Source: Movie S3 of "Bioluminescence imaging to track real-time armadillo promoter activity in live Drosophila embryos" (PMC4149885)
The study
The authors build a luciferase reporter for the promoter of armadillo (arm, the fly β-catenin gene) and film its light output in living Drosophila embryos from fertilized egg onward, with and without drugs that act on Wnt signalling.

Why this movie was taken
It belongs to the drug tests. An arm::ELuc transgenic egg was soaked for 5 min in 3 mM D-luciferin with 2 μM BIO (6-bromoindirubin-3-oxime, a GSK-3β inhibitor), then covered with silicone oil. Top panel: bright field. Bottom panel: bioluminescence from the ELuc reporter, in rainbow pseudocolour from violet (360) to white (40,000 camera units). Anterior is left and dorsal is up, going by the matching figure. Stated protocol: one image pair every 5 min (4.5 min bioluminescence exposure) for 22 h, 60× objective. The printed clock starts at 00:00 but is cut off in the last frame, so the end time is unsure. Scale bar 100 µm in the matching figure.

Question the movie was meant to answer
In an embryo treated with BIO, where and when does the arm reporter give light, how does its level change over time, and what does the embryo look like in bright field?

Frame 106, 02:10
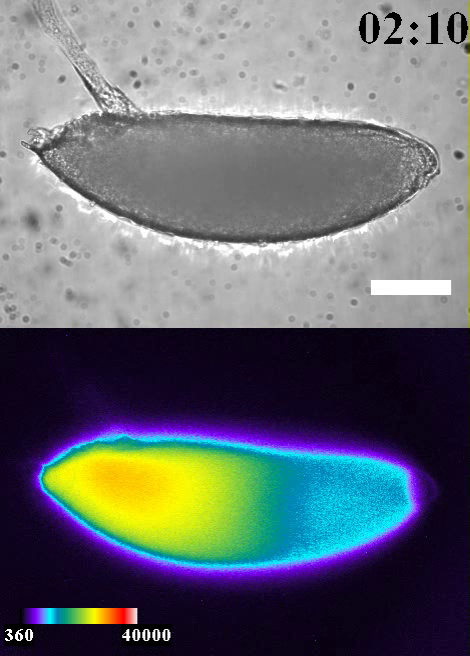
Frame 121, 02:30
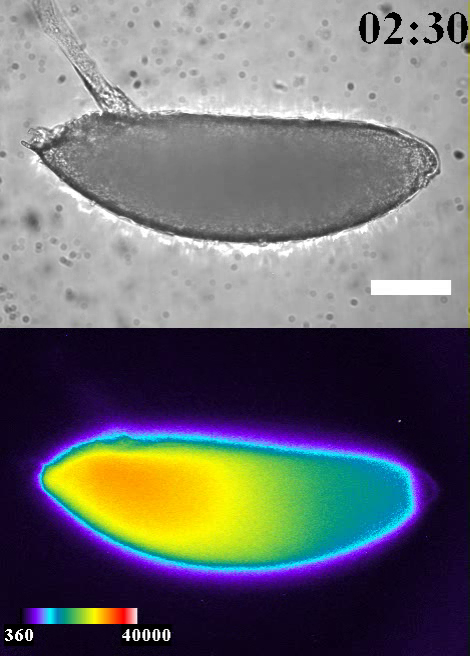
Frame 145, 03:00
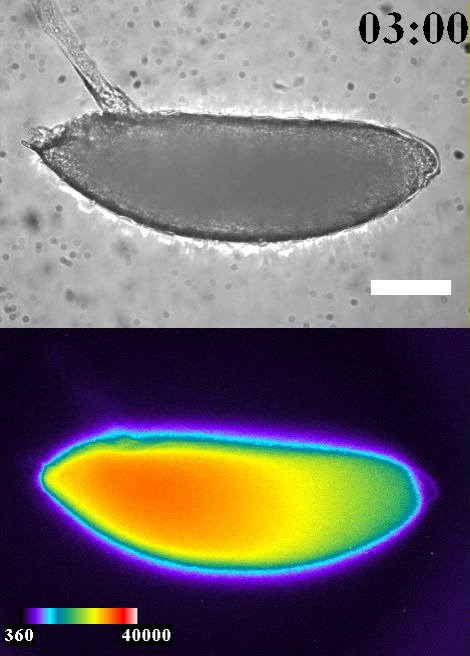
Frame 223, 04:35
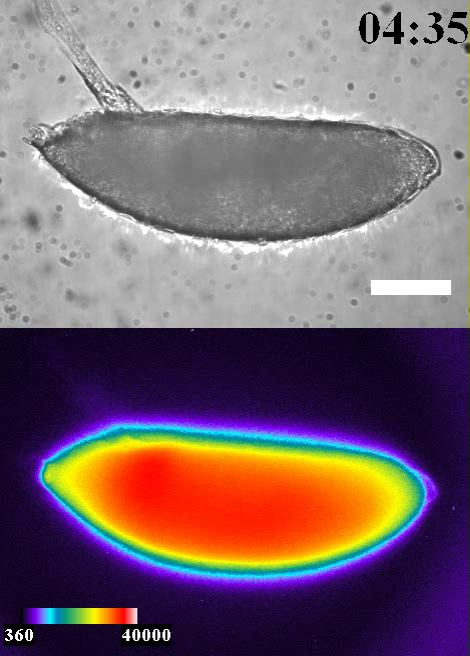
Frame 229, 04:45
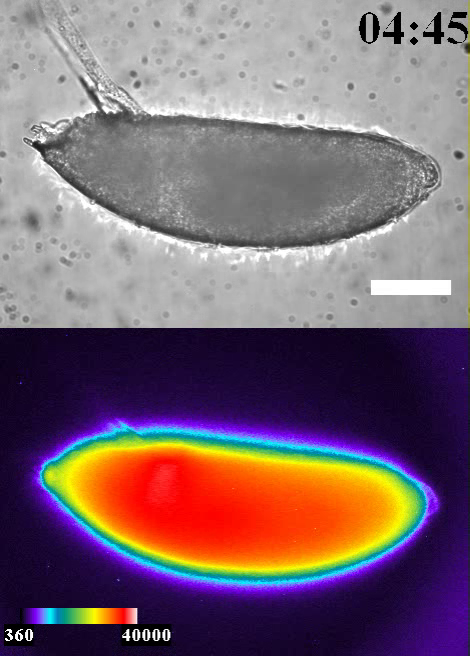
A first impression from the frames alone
Coarse yolk granules and ELuc light surge forward together, then rebound within minutes. Frames and notes show granules appearing along the posterior ventral side by 04:05 and gathering by 04:20. They advance roughly 100 µm in the 10 minutes to 04:45, about 10 µm/min, and partly rebound by 04:55. Light shifts the same way: an anterodorsal focus and a ventral-posterior maximum at 04:35 become a merged anterior focus at 04:45, which then slides back. arm transcription cannot move this fast, so the interior was probably carried. An embryo with no visible cells or furrows that still makes one large reversible movement is unusual. Possible causes are a delayed contraction or gastrulation-like attempt, a cortical contraction in a syncytial or unfertilised egg, or collapse of the cytoplasm.

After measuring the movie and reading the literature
Arrested fly egg's yolk sloshes, then egg slips
In one drug-treated fly egg that never forms visible cells, a patch of coarse granules drifts backward and then forward about four hours into filming, but its biggest jump comes as the whole eggshell slips, so the reported surge and rebound is partly a change of view and the light does not move in step with the granules.

First, what cannot be tested here. This is one event in one BIO-treated egg, with no solvent or dead-egg control and no marker for membranes, nuclei or myosin. Velocimetry, the test the first reader proposed, found no coherent motion but also missed a known shell shift, so it decides nothing.

A healthy fly embryo builds a cell layer and folds it; the untreated and ionomycin embryos do so in plain view. The BIO egg shows no such layer. The first reader saw its interior lurch forward at about 04:40 and rebound, with the light following. The pixels support part of this.

Seen: coarse granules gather on the ventral side from about 03:55. The patch first drifts backward, by some 90 um over 20 minutes, which the report missed. It then steps forward about 43 um between 04:15 and 04:20, stalls, and gains another 40 um by 04:35. Through this the shell is almost still, correlating at 0.96-0.98 from image to image, as in the quiet baseline. Something inside the egg changed first.

Missed: the largest step, 04:35 to 04:40, falls in the interval when the whole egg moves. The shell pivots 1.7-1.9 degrees and drops about 7 um. Debris is unchanged (at least 0.99) while anterior shell and appendages look different (0.33 and 0.10), and appendages stay displaced after rigid alignment. The egg slipped, probably with some roll or tilt. Yolk seen before and after need not be the same yolk, so a speed across that step is unsafe.

Weak: the rebound. The leading edge retreats about 38 um by 05:00, then advances again by 05:10.

Against the claim: the light. Its brightest spot goes forward before the granule jump and is already drifting back during it; only the later retreat overlaps. Mean light dips 6% and recovers. The whole-egg centre of light moves a pixel or less, and redistribution is smaller than in the earlier filling phase.

My reading, an inference, is that yolk in an arrested or dying egg was stirred and the egg then slipped, perhaps tipped by its own contents. Active contraction and passive degeneration both remain possible. Moving arm promoter activity is not needed, as the first reader said.

The paper says only that no development was observed, and its figures skip the window. Chaotic cytoplasmic movements in arrested fly embryos are known (PMC7608951). What is left is one new example, chiefly a warning that light patterns here can shift without any change in promoter activity.

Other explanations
1) Active cortical contraction or abortive gastrulation-like attempt: about 15%. For: back-then-forward travel of ~35-90 um at up to ~9 um/min is within speeds of cortex-driven flow (0.3 um/s = 18 um/min). Against: no furrow or cell layer; roughly 2 h after gastrulation in S1/S2 by the movie clocks; no marker.
2) Passive degeneration, a travelling clearing or coarsening front without transport: about 15%. For: permanent rise in texture, PIV null. Against: patch is compact, reverses direction and leaves a smooth zone behind.
3) Wholly a view change (roll, tilt or focus): about 10%. For: it explains the largest step. Against: back-and-forth shift before the slip with shell correlation 0.96-0.98; debris constant.
4) arm promoter activity moving: below 1%.
5) Splice or compression as cause: not supported, debris and baseline shell are continuous; compression does limit PIV.

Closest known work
PMC7608951 (opened, passages), the nearest: interphase-arrested Drosophila embryos show 'anomalous chaotic cytoplasmic movements' about when cellularisation was expected; better-arrested ones make rudimentary gastrulation movements. Same: disordered interior movement in an arrested fly embryo. Differs: cyclin RNAi, nuclear marker, no BIO or luciferase. Left as new: the back-then-forward order, seen once, and the egg slip.
PMC10645513 (opened, passages): axial cytoplasmic flow driven by cortical contraction, ~0.3 um/s cortical amplitude in cycle 6. Differs: early, cell-cycle-linked, repeated.
PMC11586522 (opened, passages): cytoplasm is viscous; cites an acellular embryo that makes only a small superficial furrow. Differs: no axial surge.
PMC5843464 (abstract opening only): myosin-driven flow in normal gastrulation.
Searches on unfertilised eggs and BIO in fly embryos found no report of this event; the search covers titles and abstracts only.

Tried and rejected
Template PIV on high-passed bright field: failed its positive control. Early texture kymographs contaminated by the shell edge; replaced by eroded or edge-excluded masks in a bright-field egg frame. Light-outline egg frame was biased at 04:40 because the slip fell near the 4.5 min exposure. Stage drift and focus jump tested with debris and rejected. My first draft gave a steady 2-4 um/min forward creep and left out the earlier backward shift already visible; a check corrected this. Light centre of mass showed no surge.

